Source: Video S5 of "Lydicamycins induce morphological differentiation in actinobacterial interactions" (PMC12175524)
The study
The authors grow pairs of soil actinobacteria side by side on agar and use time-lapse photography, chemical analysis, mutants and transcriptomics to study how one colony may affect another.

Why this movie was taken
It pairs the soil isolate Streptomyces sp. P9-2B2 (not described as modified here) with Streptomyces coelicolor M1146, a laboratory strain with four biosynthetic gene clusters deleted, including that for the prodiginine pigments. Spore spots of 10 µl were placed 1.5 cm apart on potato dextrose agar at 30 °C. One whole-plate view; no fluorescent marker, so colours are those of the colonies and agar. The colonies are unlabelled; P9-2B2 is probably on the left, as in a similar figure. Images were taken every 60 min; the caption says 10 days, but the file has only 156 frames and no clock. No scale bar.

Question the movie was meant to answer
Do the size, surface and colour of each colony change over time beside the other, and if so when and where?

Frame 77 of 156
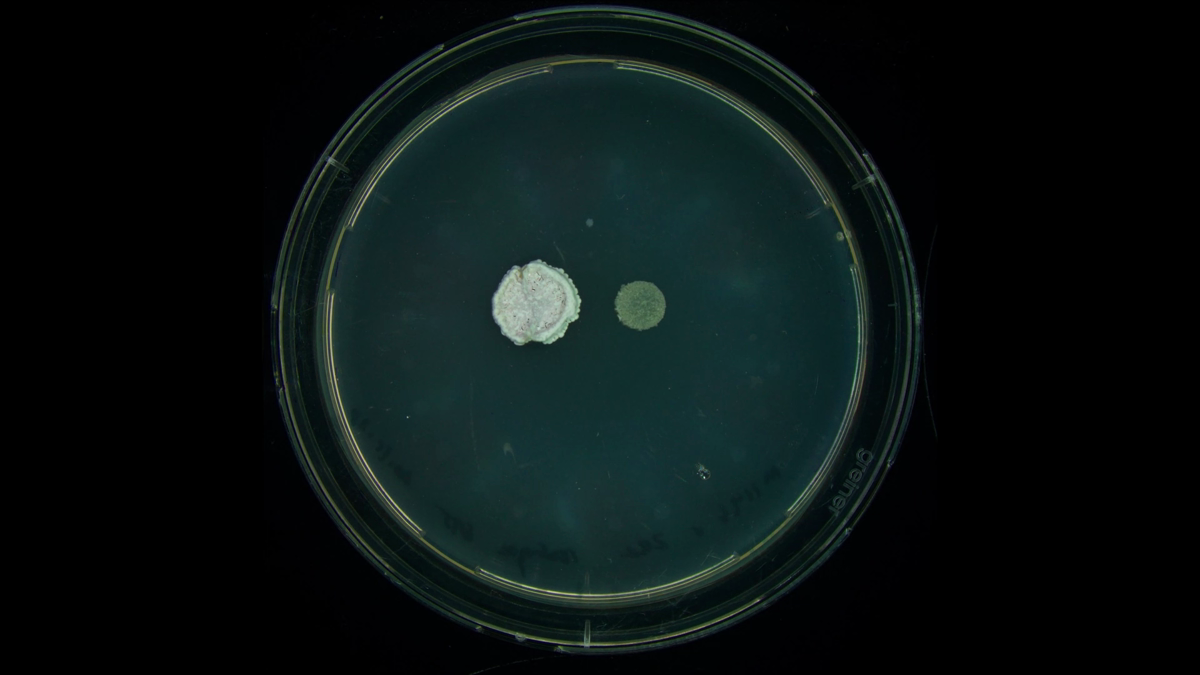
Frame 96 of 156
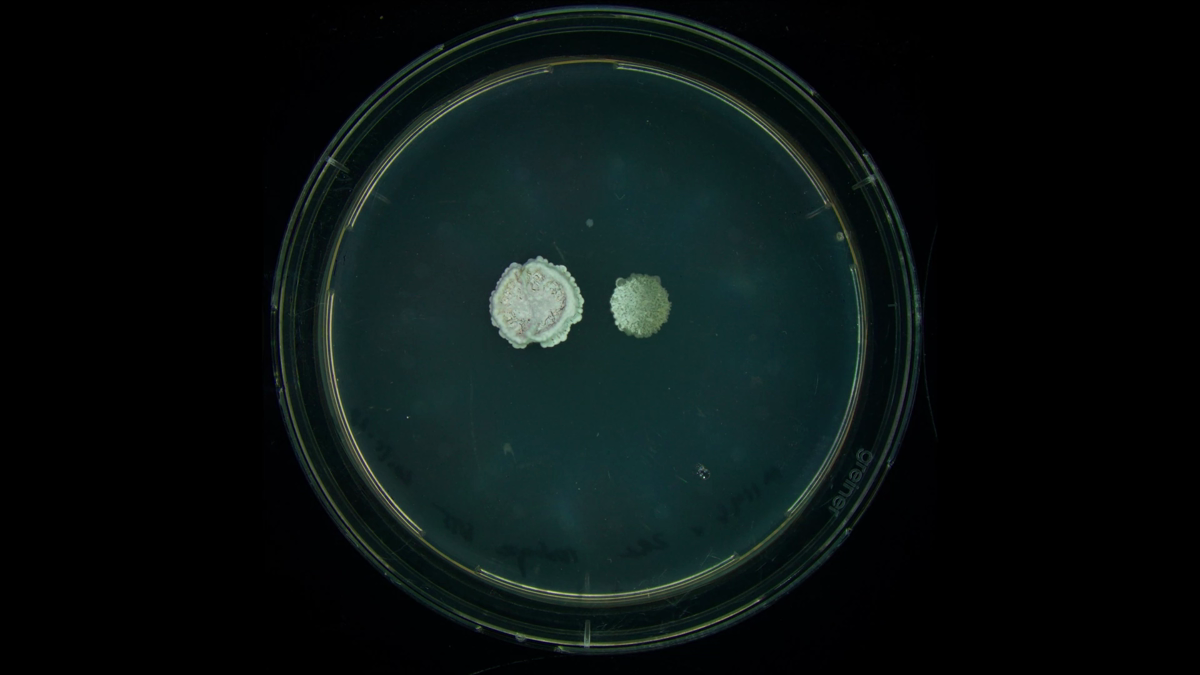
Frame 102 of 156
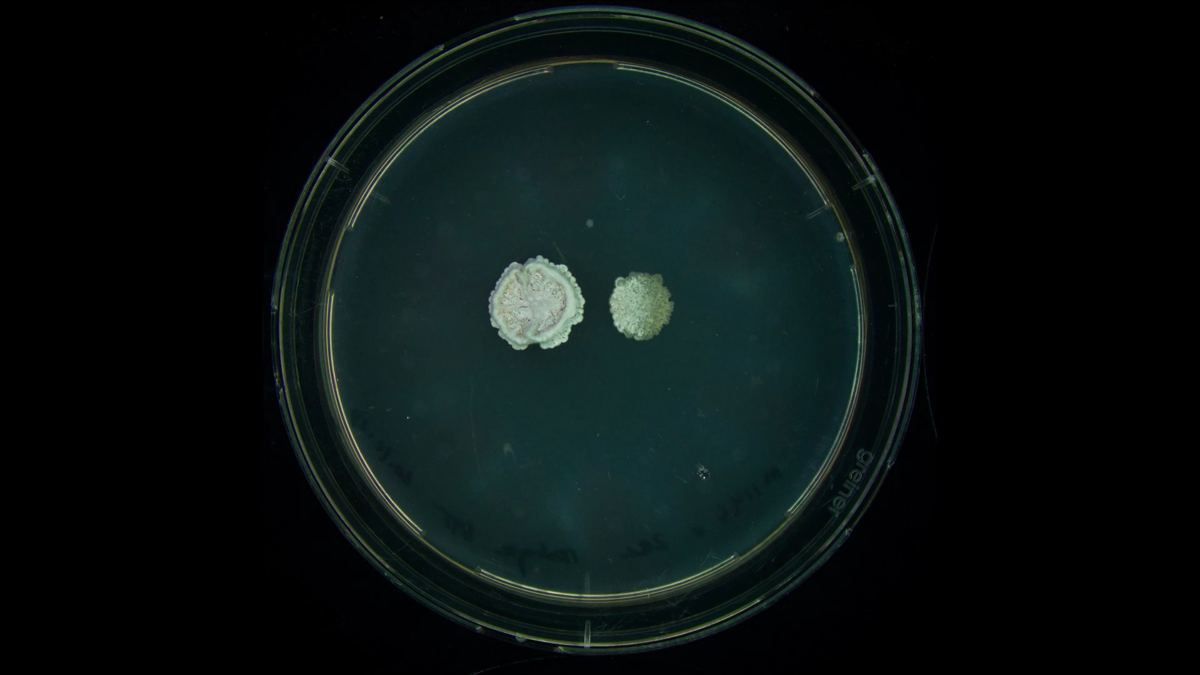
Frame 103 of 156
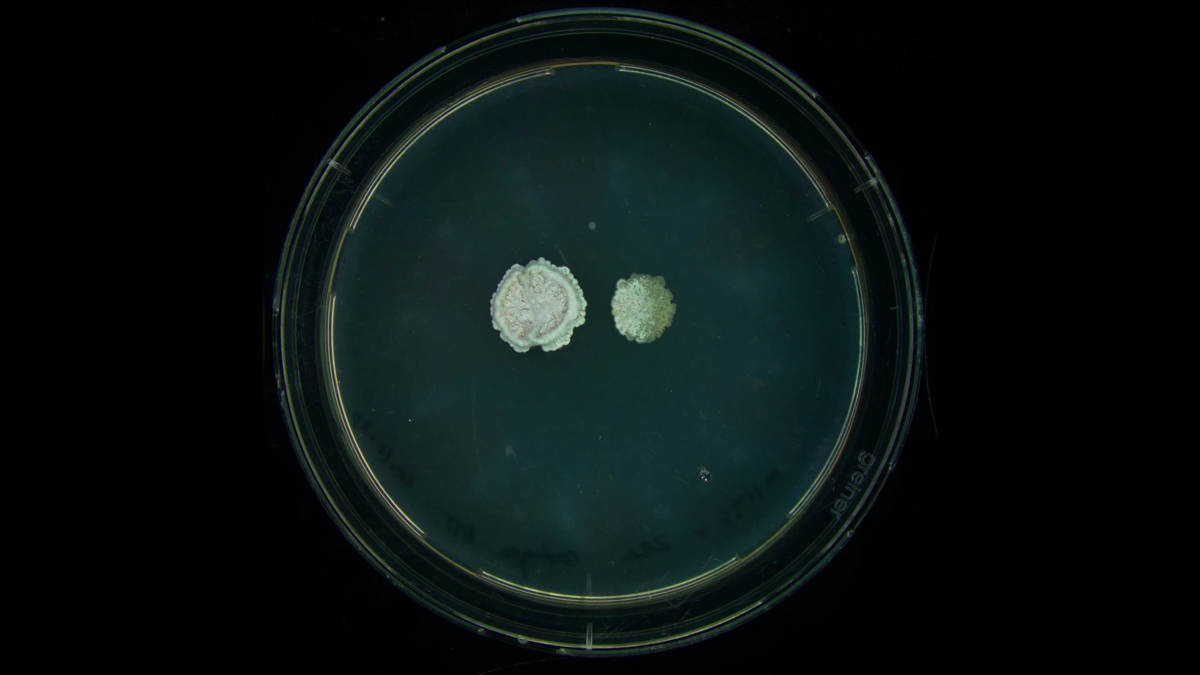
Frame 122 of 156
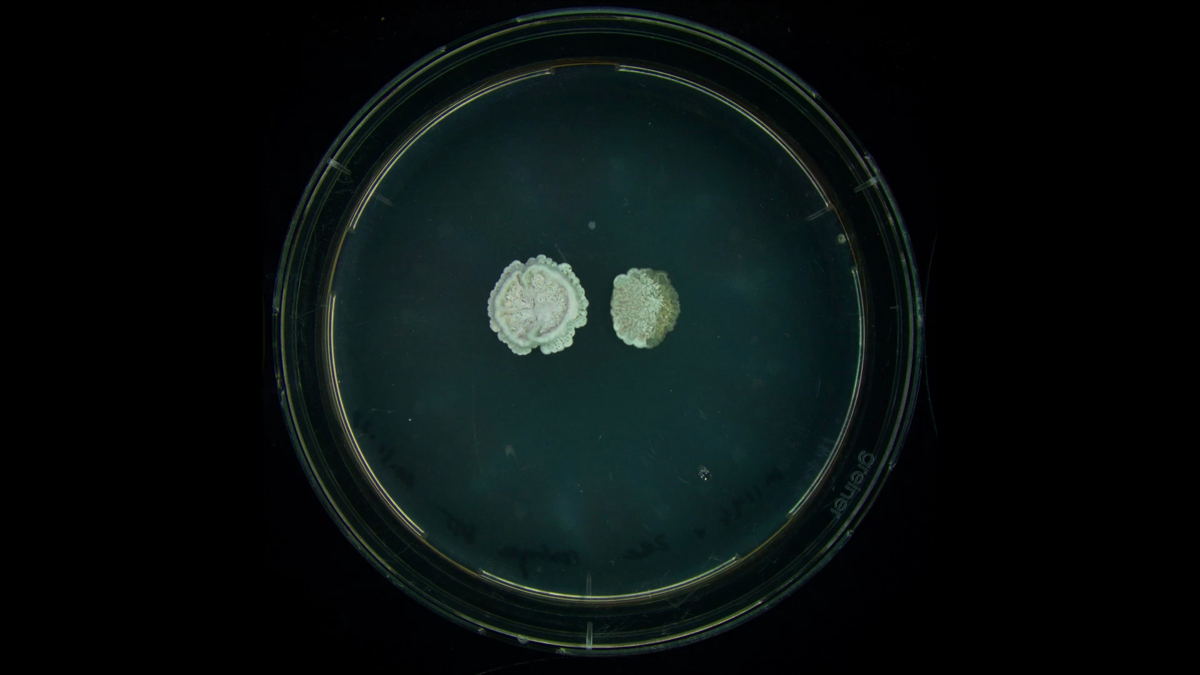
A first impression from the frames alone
Probable aerial development of M1146 starts at the facing margin and crosses the colony away from the neighbour. Pale, rough growth appears first on the facing margin, covers over four-fifths of that half by frame 96, and leaves the far half yellowish. An age-driven programme in a round colony should run from centre to edge, but this one runs across the colony along the line joining the two partners, which points to an external gradient. It occurs in a strain lacking four major biosynthetic clusters, so those products are not needed for it. Inferred cues are a secreted metabolite or siderophore from P9-2B2, or local starvation. Tissue age alone does not predict this axis within the original, evenly inoculated spot.

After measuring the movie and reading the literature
Neighbour-side whitening of M1146 confirmed, already reported
One Streptomyces colony whitens first on the side facing its neighbour and the whitening then moves across it, and the source paper already reports this as a sporulation wave that it attributes to the neighbour's lydicamycin antibiotics.

The source paper already reports this finding, and the movie bears it out. No movie shows M1146 alone or beside the lydicamycin-deficient mutant, so the cause in this strain cannot be tested here.

In the single M1146 colony filmed, whitening starts on the side facing the neighbour. After registering frames to the plate rim, including a two-pixel step at frame 103, the near third of the original spot brightened at about frame 82, the middle at 90 and the far third at 103. A straight gradient explained 76% of the timing, distance from the centre 11%. The early side matched the partner's bearing (174-186 degrees against 180.8). This holds for a strong brightness rise; with the most sensitive threshold the bearing was 160 degrees, about 20 off, matching a weak tilt present before frame 78.

Two details alter the first reader's picture. The facing margin bulged by frame 70, before whitening, then stopped at about frame 102 while the far margin kept growing. And whitening never covered the colony: it peaked at 69% of the area and later fell.

By eye, all eight wild-type pairs in the four movies viewed whiten from the facing side: one M1146, one M145 (late, patchy), three Kitasatospora P9-2B1 and three P9-2B3. The partner is on the left in some and on the right in others, so direction follows the neighbour. I did not open the P9-2B4 movie. Automatic direction fits in the other movies were not discriminating. In the one mutant pair, P9-2B1 stays yellow with no wave, apart from a few grey flecks on its lower margin.

The paper names the wave in M145 and M1146 and says it starts nearest P9-2B2 in P9-2B1. Its figures show lydicamycins in the sporulating zone, loss with distance and loss with the mutant. RNA from facing halves of M1146 shows developmental genes raised at days 4 and 9, though almost nothing at day 7.

Lydicamycin from the neighbour is the best explanation, at about 75%. Its extension to M1146 is inference: the mutant and pure-compound tests used P9-2B1, and the mutant is itself slow to develop. Starvation by the larger neighbour is the main rival. A siderophore cue is known in another Streptomyces but is less likely here.

What is left as new is small: M1146's cover is incomplete in this movie, whereas the text speaks of full sporulation within 24 h. The paper's note of half-converted colonies at day 9 already hints at it. I score it low.

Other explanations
1) Local starvation or another change caused by the larger neighbour: about 15%. For: also directional; P9-2B2 is larger and the facing edge stops growing; never tested in M1146. Against: the mutant also grows beside P9-2B1 without a wave and pure compound works in P9-2B1, though the mutant is delayed. 2) Siderophore cue from P9-2B2: about 6%. For: known in another Streptomyces. Against: S. coelicolor makes its own desferrioxamine and the source paper thinks this route rare; not tested here. 3) Lighting, drying, uneven inoculum or camera artefact: about 3%. For: weak off-axis tilt before frame 78. Against: that tilt is about a tenth of the later one, texture changes too, and the early side swaps with the partner in other movies. 4) Intrinsic age programme: about 1%. Radius explains 11% of onset variance v 76% for a plane.

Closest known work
Nearest: PMC12175524 (opened; source): same movie, pair, wave and proposed cause. Left over: a measured onset map, the unwhitened far growth and the stalled facing edge, from one colony. PMC7760128 (opened): loss of prodiginines makes S. coelicolor sporulate earlier, which fits M1146 responding sooner than M145; no neighbour or direction. PMC8510531 (opened): S. coelicolor pigmentation strongest in the quarter of the patch nearest an interacting actinomycete; same directional response, different output. PMC13061897 (opened): a neighbour's desferrioxamine B drives directional growth and aerial hyphae in another Streptomyces; same kind of effect, different cue. PMC13538131 (opened): review; the passages returned do not describe this wave. Goadsporin and desferrioxamine E precedents read only through the source paper.

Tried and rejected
Plate drift and the frame-103 step as cause: rejected, as the gradient predates the step. Lighting: unlikely, with the weak early tilt stated above. Radial age programme: R2 0.11. Automated direction fits in the other movies did NOT give independent support. In P9-2B1 and P9-2B3 several fits already pointed near the partner before whitening (e.g. -8 degrees at frame 60, 9 and 3 degrees at frame 84), probably because colonies grow unevenly within a fixed disc; late in the wave they reverse (e.g. -162, 170, 180 degrees off) as near tissue greys first; and P9-2B1 pair 1 was already 134 degrees off at frame 180. In the mutant movie the fit gives a constant off-axis tilt. M145 was not fitted. Repeats and absence therefore rest on viewed images. That the four deleted clusters are not needed is fair for this strain but not new, since M1146 was chosen to lack prodiginines.

